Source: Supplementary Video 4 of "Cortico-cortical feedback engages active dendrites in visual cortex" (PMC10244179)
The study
The authors ask how feedback from the higher visual area LM acts on primary visual cortex (V1). They combine two-photon optogenetic stimulation of LM neurons with two-photon calcium imaging in V1 of living Tlx3-cre mice.

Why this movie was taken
It belongs to experiments that stimulate chosen LM targets while imaging dendrites in V1. The frames show several apical tuft dendrites of one V1 layer 5 pyramidal neuron with very sparse GCaMP6s expression (greyscale, brighter when calcium rises). LM neurons, outside this view, express the soma-targeted excitatory opsin C1V1. Pink arrowheads mark two spines on the same branch, selected in an earlier mapping step. A lightning symbol at top left marks photostimulation. Single panel; three individual trials, then a further stretch of recording. In these experiments stimulation lasted 500 ms and fields were 80 to 150 µm wide; the frame rate and scale of this movie are not stated.

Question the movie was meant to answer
Does calcium change in these spines and dendrites around LM photostimulation, where, how far along the dendrites, and does it differ between trials?

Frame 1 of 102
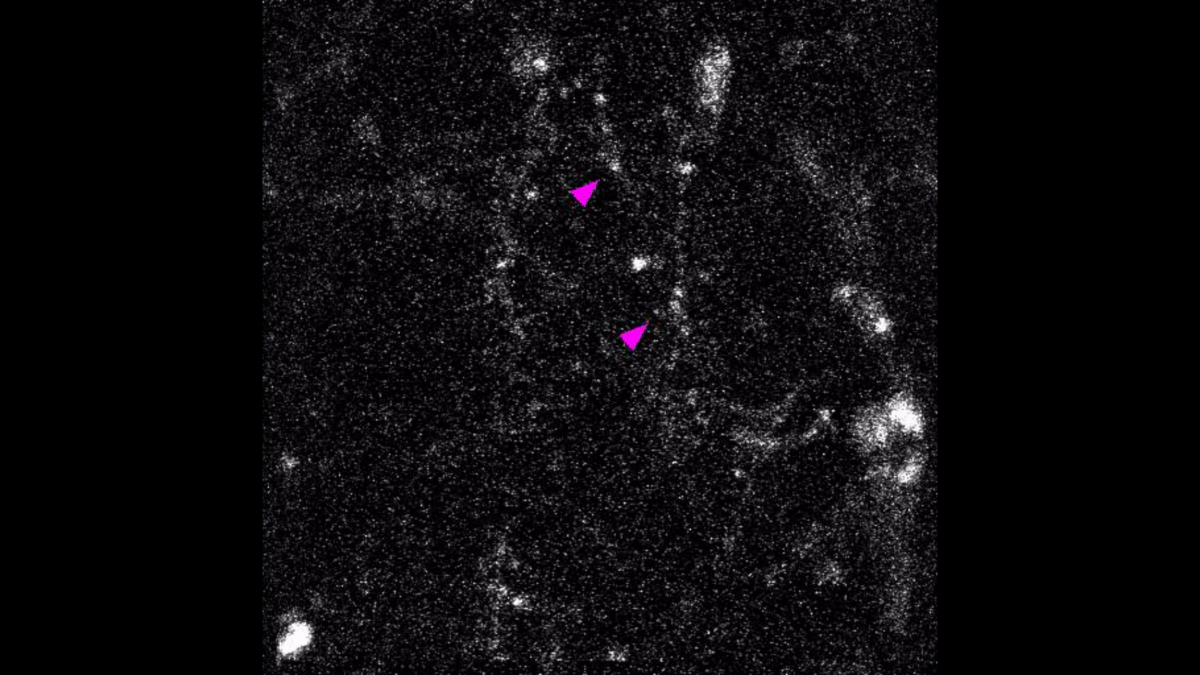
The apical tuft of a layer 5 pyramidal neuron is at rest in this opening frame, before any photostimulation is marked. Layer 5 cells send their tufts into superficial V1, where layer 1 is known to carry axons from higher areas such as LM. Each spine typically houses one excitatory synapse. Glutamate there opens AMPA and NMDA receptors, and the calcium that enters can stay within the spine head, because the thin neck isolates it. With enough clustered input, or when a spike travels back from the soma, voltage-gated calcium channels and NMDA receptors can instead load whole branches. GCaMP6s reports both kinds of event, though its slow decay outlasts them.

The experiment will drive LM somata through C1V1 and ask whether their axons excite the two marked spines, and whether calcium stays there or spreads.

For now the branch bearing those spines is only a faint, broken line of puncta, and neither spine stands out strongly, so resting calcium is probably low. A few brighter spots and patches lie elsewhere, the strongest well away from the marked branch. A single frame cannot tell whether these are active, hold more indicator or belong to other processes, so they serve as a baseline for later comparison.

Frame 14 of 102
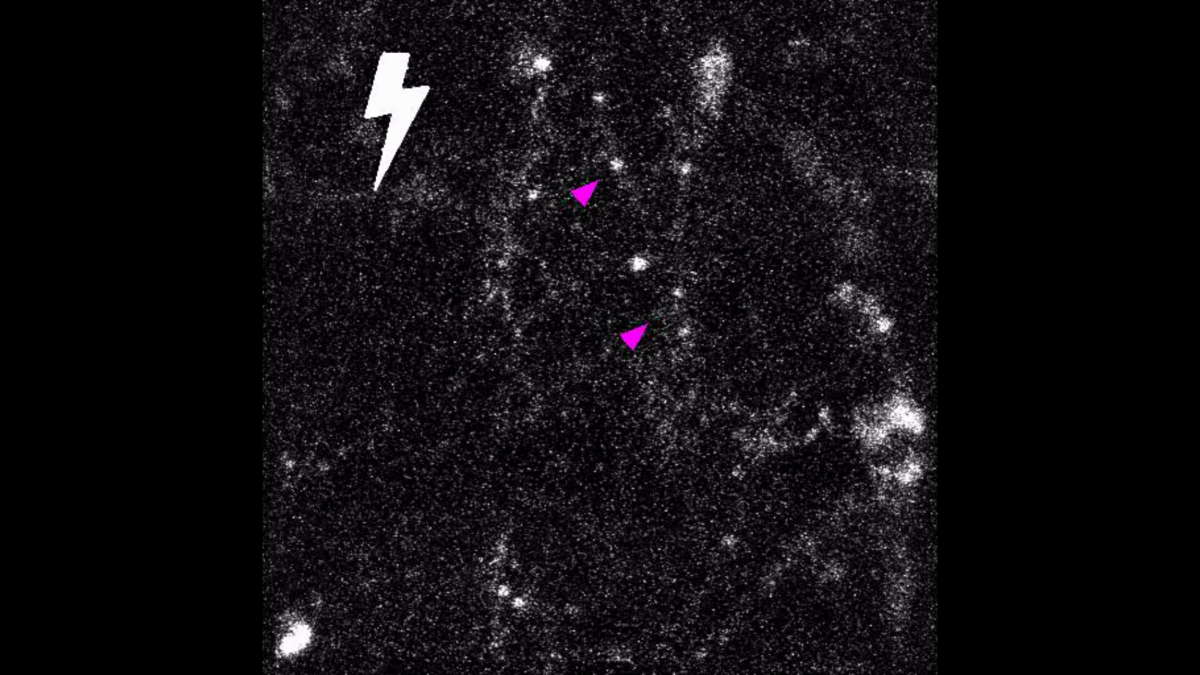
Photostimulation is newly marked, but the layer 5 tuft has not yet clearly responded: the upper marked spine is only slightly above its earlier flicker, the lower one is unchanged, and no calcium rise fills their branch. This is not evidence that the LM synapses failed. LM somata must first be driven to spike through C1V1 and their axons must release glutamate in V1. Those steps probably take milliseconds to tens of milliseconds, but GCaMP6s then needs roughly a hundred milliseconds or more to report the calcium entry, so a response may still be building.

The tuft is not perfectly still beforehand. A punctum at the far end of a neighbouring branch dims, then brightens over about two frames before the stimulus and stays bright, while the dendrite beneath it changes little. This could be spontaneous synaptic calcium confined to one spine, or a small focus shift in the living brain. Either way, its timing rules out LM photostimulation as the cause.

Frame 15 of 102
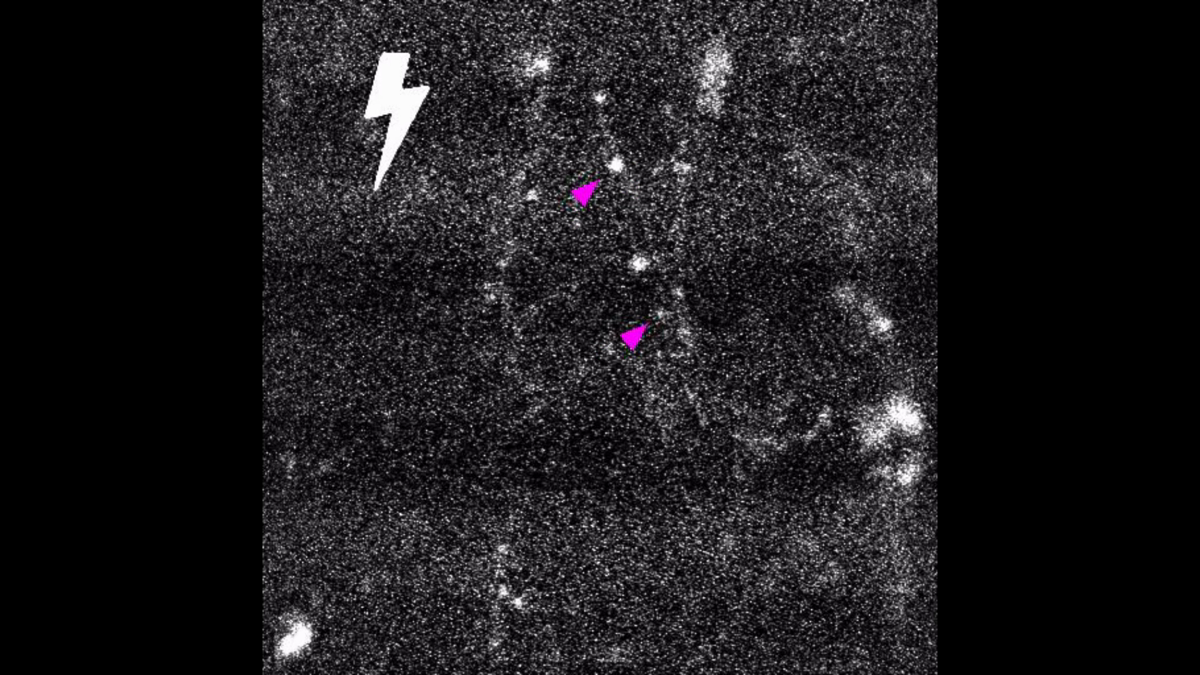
The two marked spines are probably beginning to take up calcium in the first frame strongly affected by photostimulation. The overall haze rises in broad horizontal bands that cross dendrites and empty neuropil alike; this is probably stimulation light reaching the detector during the line scan, so it marks when LM is being driven but makes weak signals harder to judge.

Against that haze, the upper marked spine becomes clearly brighter than in any earlier frame, and a faint spot appears where the lower marked spine lies. Steady puncta nearby do not gain, so added light alone does not account for either change. The likeliest start is glutamate from LM axons opening AMPA and NMDA receptors, but one frame of signal needs to persist or grow before it counts as a response.

The dendritic shaft between the two spines does not fill in, and the neighbouring branches of the tuft do not gain. So neither a branch-wide calcium spike nor a back-propagating somatic spike is evident so far.

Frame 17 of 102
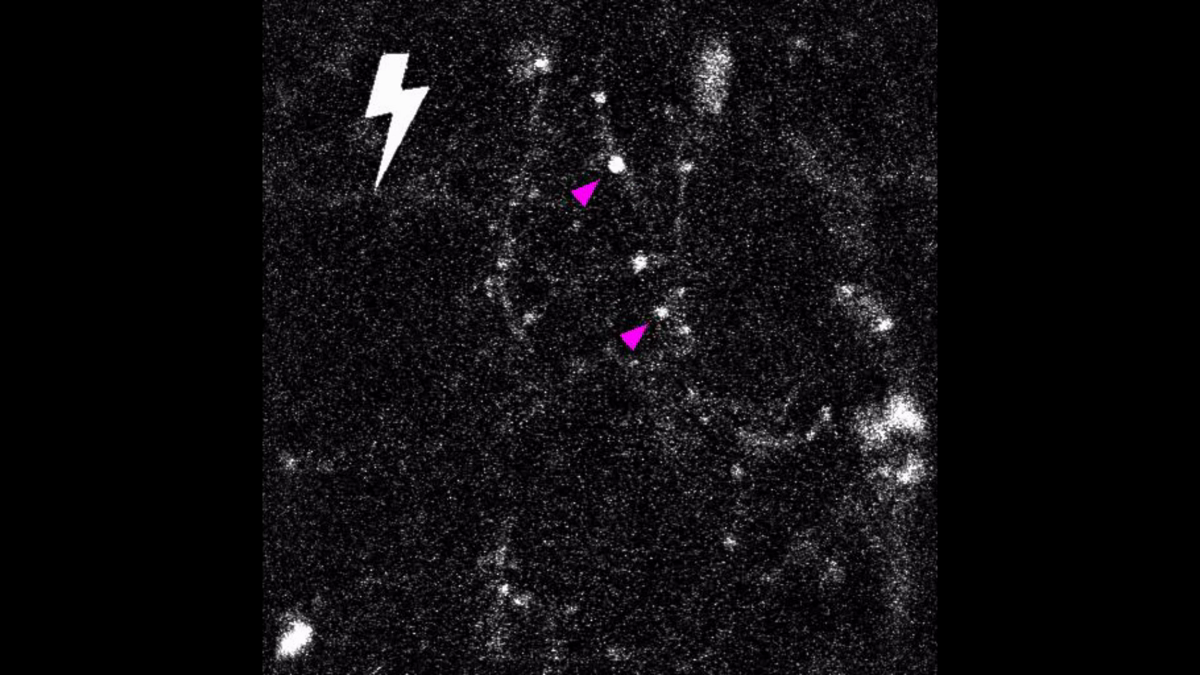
The two marked spines are now taking up calcium while LM is being driven. The upper spine swells into a compact, intense spot that reaches the display limit over two successive frames, and the faint spot at the lower spine persists and grows to several times its resting signal. Both gain while the background haze falls, so added stimulation light cannot explain it. The earlier hint at the lower spine therefore holds up as a response.

LM axons probably release glutamate onto these spines, opening AMPA and NMDA receptors. The signal began with the first strong haze and is still high as the haze clears, as expected if GCaMP6s lags the input slightly. Indirect input through other V1 neurons remains possible.

Calcium stays largely local: the shaft joining the two spines does not fill, although a short stretch beside the upper spine may gain a little. The steady bright punctum between the spines argues against a focus shift. A faint strand beyond the upper spine and some weak puncta elsewhere are easier to see, partly because the haze has cleared. The neighbouring branches of the same tuft do not rise, which argues against a tuft-wide spike.

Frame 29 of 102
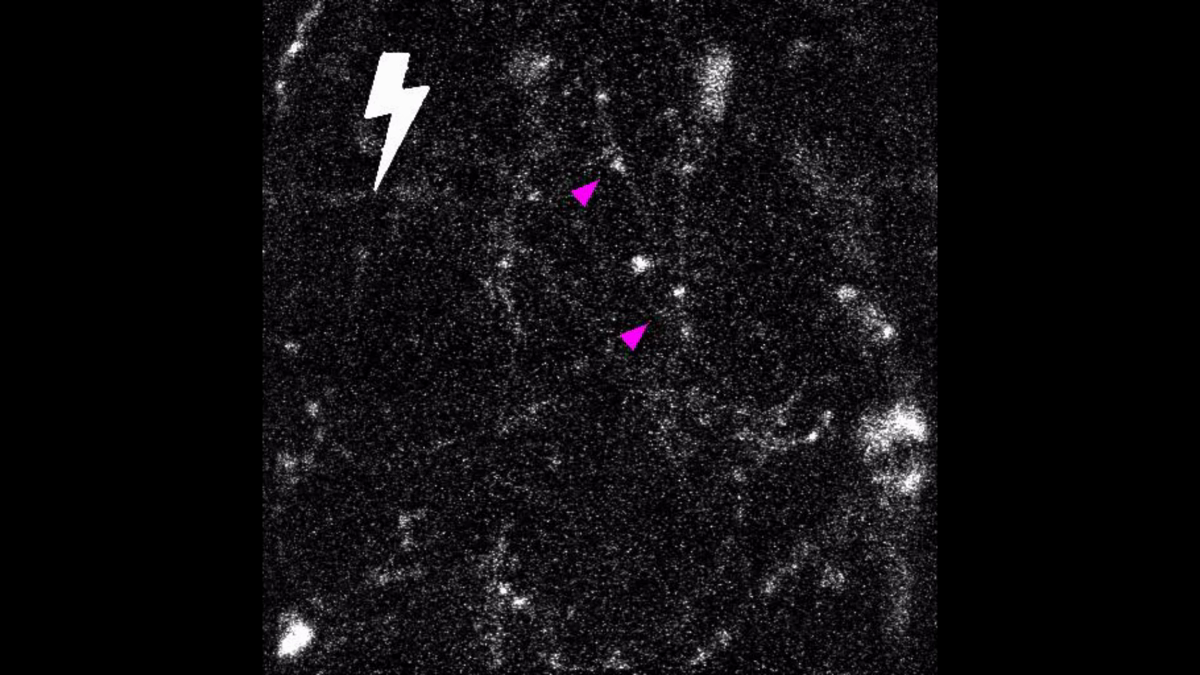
The first trial's calcium signal is clearing from the two spines, and a second photostimulation is now marked. The lower spine fell by half within about three frames and reached rest by about seven, whereas the upper spine dimmed gradually and is now a weak spot still a little above rest. Pumps, buffers and the slow unbinding of GCaMP6s probably set these tails. The upper spine may have taken up more calcium or hold more indicator, and its clipped peak prolongs its apparent brightness. The steady punctum between them argues against a loss of focus, and the shaft joining them never filled, so the response stayed largely confined to the spines.

Elsewhere, puncta across the top of the tuft and a separate thin process across the field brightened together after the stimulus and faded within a few frames, so they are probably boutons and axon of another labelled cell. A punctum beside the lower spine brightened only after that spine had dimmed and stayed bright, perhaps delayed or spontaneous input. A beaded process at the edge of the field then rises over about four frames. It starts before the second mark, and nothing else in the field jumps with it, so another axon becoming active explains it better than a focus shift. No second response is visible yet.

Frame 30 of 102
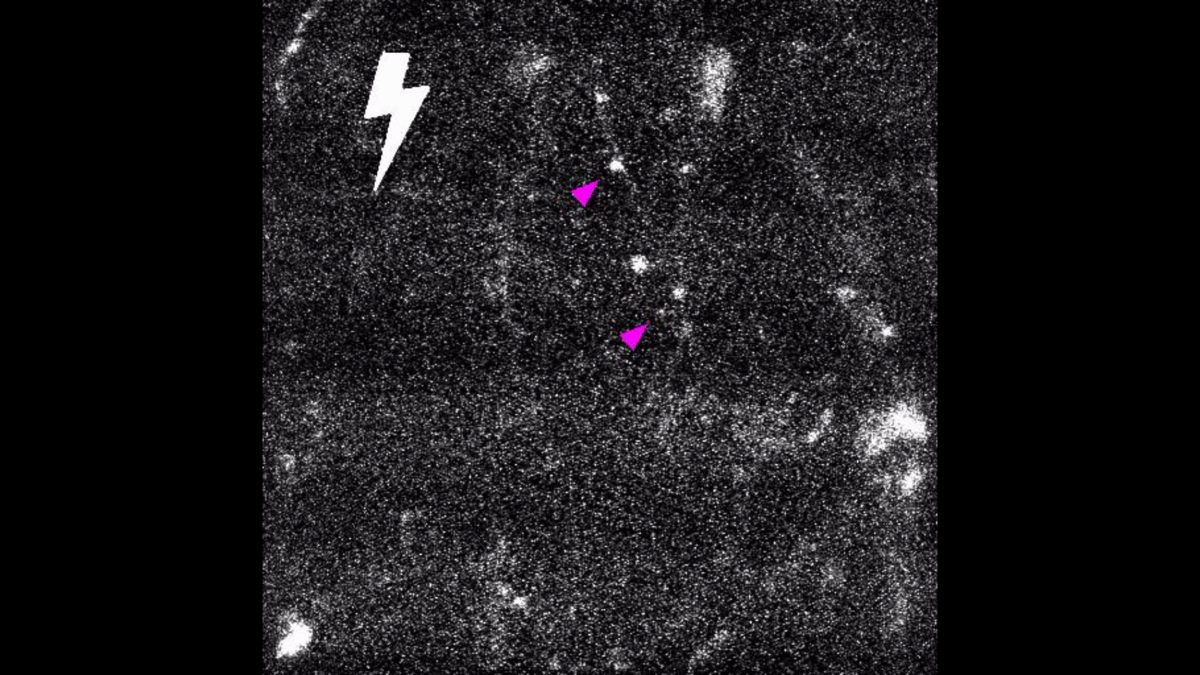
The upper marked spine is probably starting to respond to the second LM photostimulation: its weak residual signal tightens into a brighter, compact spot in the first strongly hazy frame, as in trial one. The horizontal bands of haze are probably stimulation light again, but the spine lies outside the strongest band and the steady punctum between the spines does not gain, so added light alone is a poor explanation. Renewed glutamate release from LM axons is plausible, though a one-frame rise must persist to count.

The lower spine shows only a trace of signal, and the punctum beside it dims slightly if anything. The shaft between the spines stays dark, and the neighbouring branches of the tuft do not rise, so no branch-wide or tuft-wide spike is evident. Thin processes elsewhere lose contrast, largely because haze covers them, so their fading cannot be read as falling calcium.

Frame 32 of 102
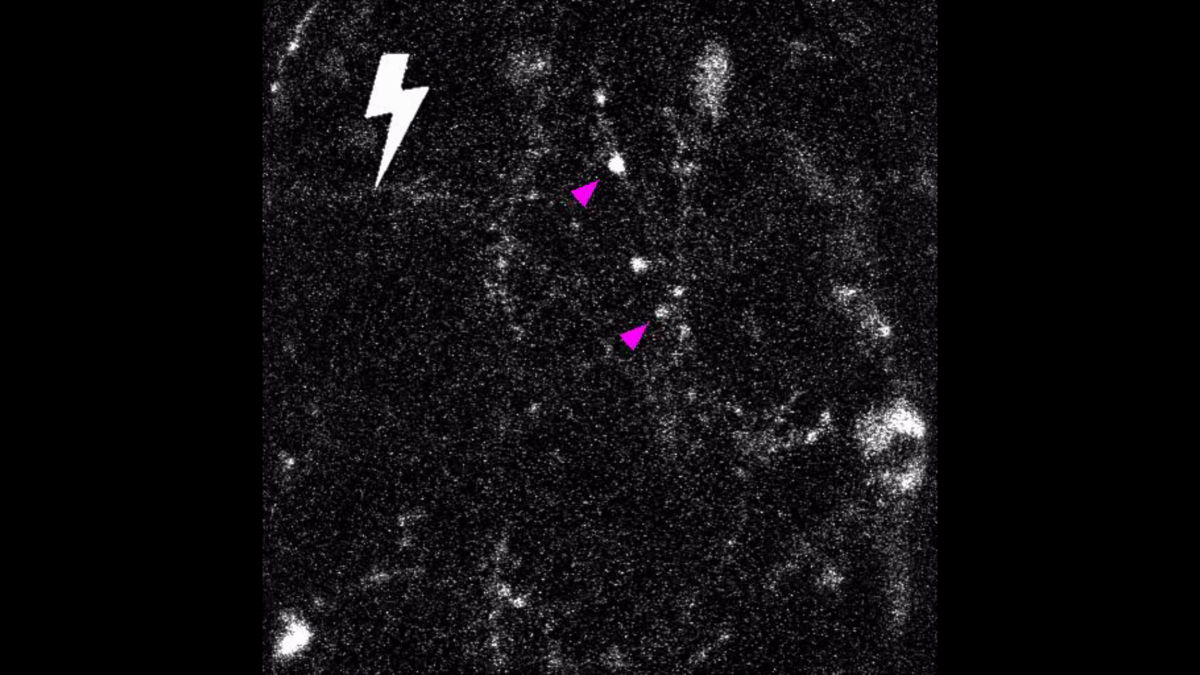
Both marked spines take up calcium again during the second LM photostimulation, which makes a chance spontaneous event a poor explanation for the first response. The upper spine strengthens over two successive frames into an intense, compact spot, confirming the tentative rise in the last note. The lower spine goes from a trace to a distinct but dimmer spot and keeps gaining as the haze clears, so stimulation light is not the source.

In both trials the rise begins with the first strong haze and is clear two frames later. The same LM synapses are probably being driven again, though a relay through other V1 neurons is still possible. The upper spot is again brighter, but it also starts brighter and reaches the display limit. Relative to rest the lower spine gains at least as much on the display, so the images cannot rank how much calcium entered each spine.

The punctum between the spines stays level, as a focus check, and the shaft joining them remains dark. A faint strand shows beyond the upper spine, as in trial one, but lower haze could reveal it without any calcium spread. The neighbouring branches of the tuft do not rise, so a tuft-wide spike remains unlikely.

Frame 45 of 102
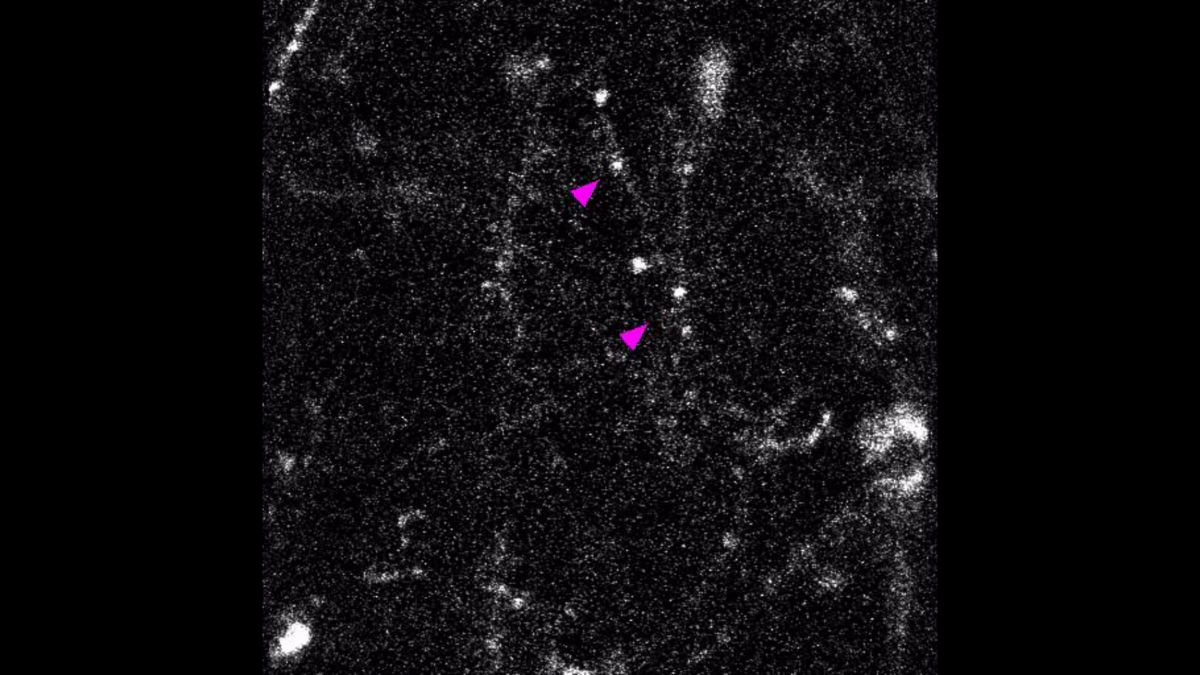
The two marked spines are clearing the calcium from the second LM photostimulation, at different rates as in trial one. The lower spine fades into the background within about five frames of its peak. The upper spine stays intense a little longer, then dims gradually to a small spot that still has some signal. Calcium pumps, buffers and slow unbinding of GCaMP6s probably set these tails. The longer upper tail may mean that more calcium entered there, or that more indicator sits there. The steady punctum between the spines again argues against loss of focus.

As the upper spine dims, a round head farther out on the same branch brightens instead and is now the stronger of the two. It rises too late and too slowly to be part of the evoked response, so spontaneous input there is possible, though a slow change of focal plane could also bring it out. The strand between them is little brighter than before the stimulus, so it is probably resting fluorescence of the dendrite rather than calcium spreading out of the marked spine.

The punctum beside the lower spine first dims, then brightens abruptly about ten frames after the stimulation light, later than in trial one, so it is not locked to the stimulus. A beaded process at the edge of the field brightens at about the same time, as another labelled axon would if it became active.

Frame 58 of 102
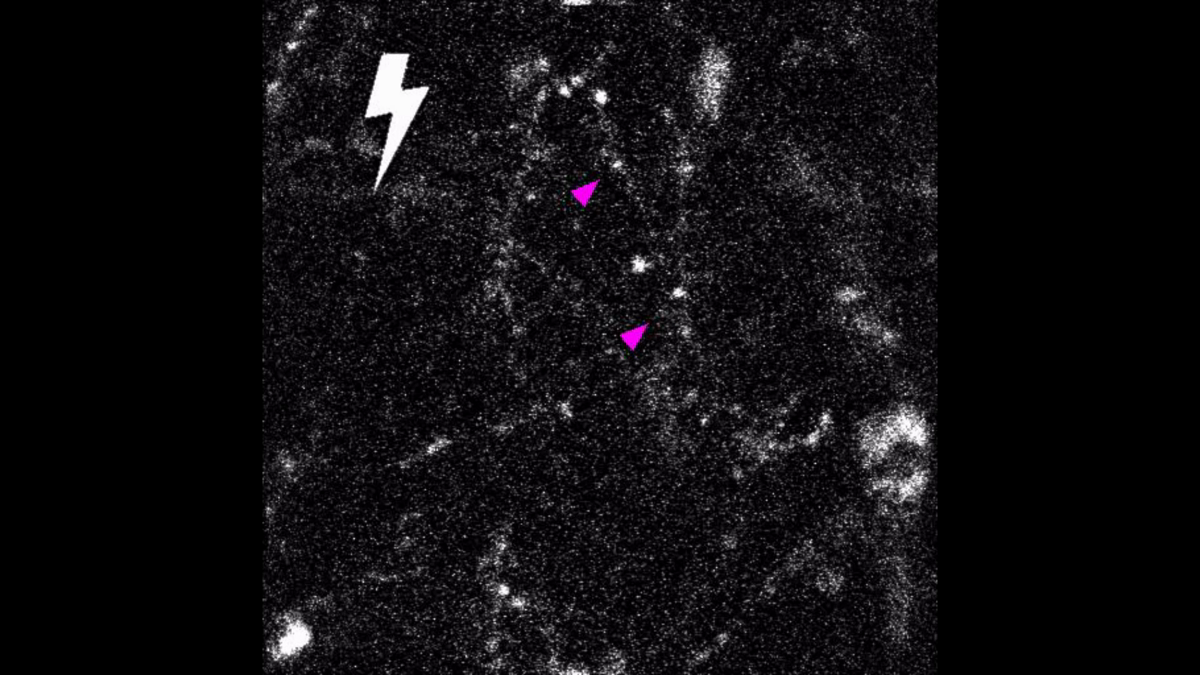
The layer 5 tuft has returned close to rest before a third LM photostimulation, which is now marked. The upper marked spine falls to its pre-experiment level over several more frames and then only flickers, so most of its evoked calcium has cleared. The lower spine stays indistinguishable from background, and neither spine is responding yet, as expected at the mark in the earlier trials. The round head farther out on the branch, by contrast, stays well above its earlier level throughout, so this part of the branch is not identical to its state before the first two trials.

The punctum beside the lower spine stays bright for much of the interval, then weakens slowly, a course that does not follow the stimulus.

One frame before the mark, the two puncta near the far end of the marked branch and the thin process across the field reappear together, just as they did after the first stimulus. Their shared timing suggests one active axon from another labelled cell, and its early start rules out this stimulation as the cause. The beaded process at the edge rises once more and fades on its own schedule, again like separate axonal activity. The large patches change slowly in outline, so the focal plane may drift gradually, but the steady punctum between the spines keeps the marked branch usable for comparison.

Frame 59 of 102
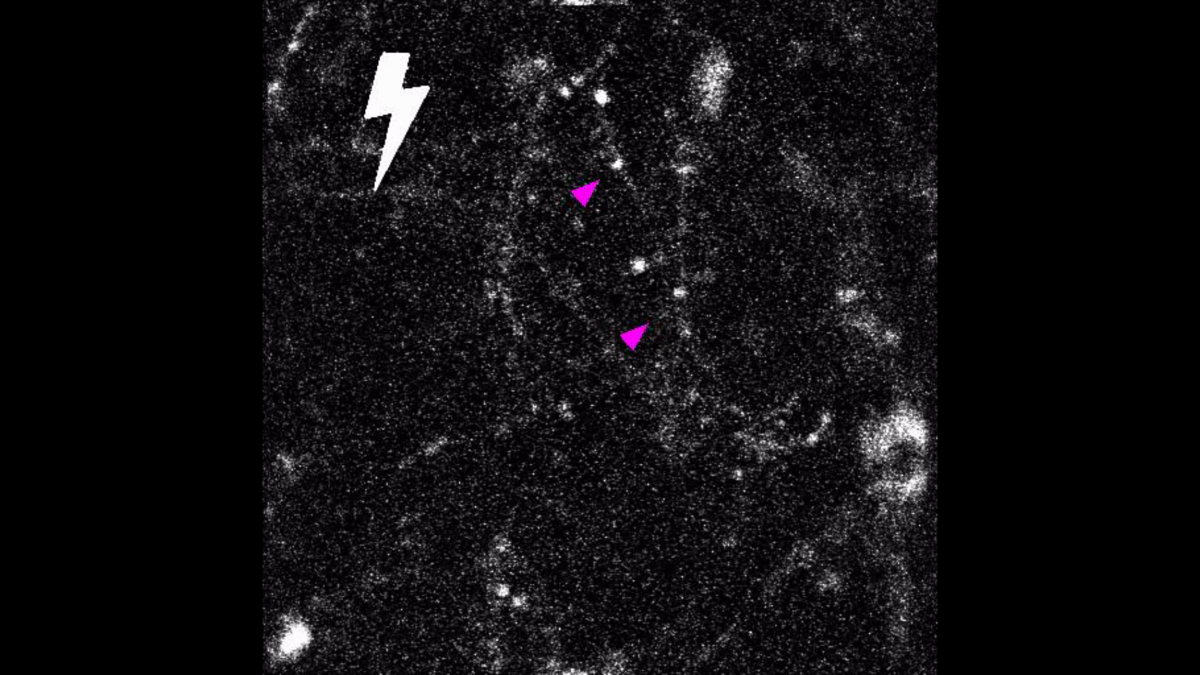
The upper marked spine may be starting its third response to LM photostimulation: its weak resting spot becomes somewhat brighter and more compact one frame after the mark, much as it did at this stage of trial one. Glutamate release from LM axons could be opening its AMPA and NMDA receptors again, with GCaMP6s only beginning to report the calcium. Strong stimulation haze has not yet appeared, and the gain is small, so it must grow over the next frames to count.

The lower spine shows no clear signal, which is expected this early and does not mean failure. The shaft joining the spines does not fill and the neighbouring branches of the tuft hold steady, so nothing suggests a branch-wide or tuft-wide spike. The two puncta near the far end of the marked branch persist without clearly gaining, as expected if they belong to an axon that was already active before the mark.

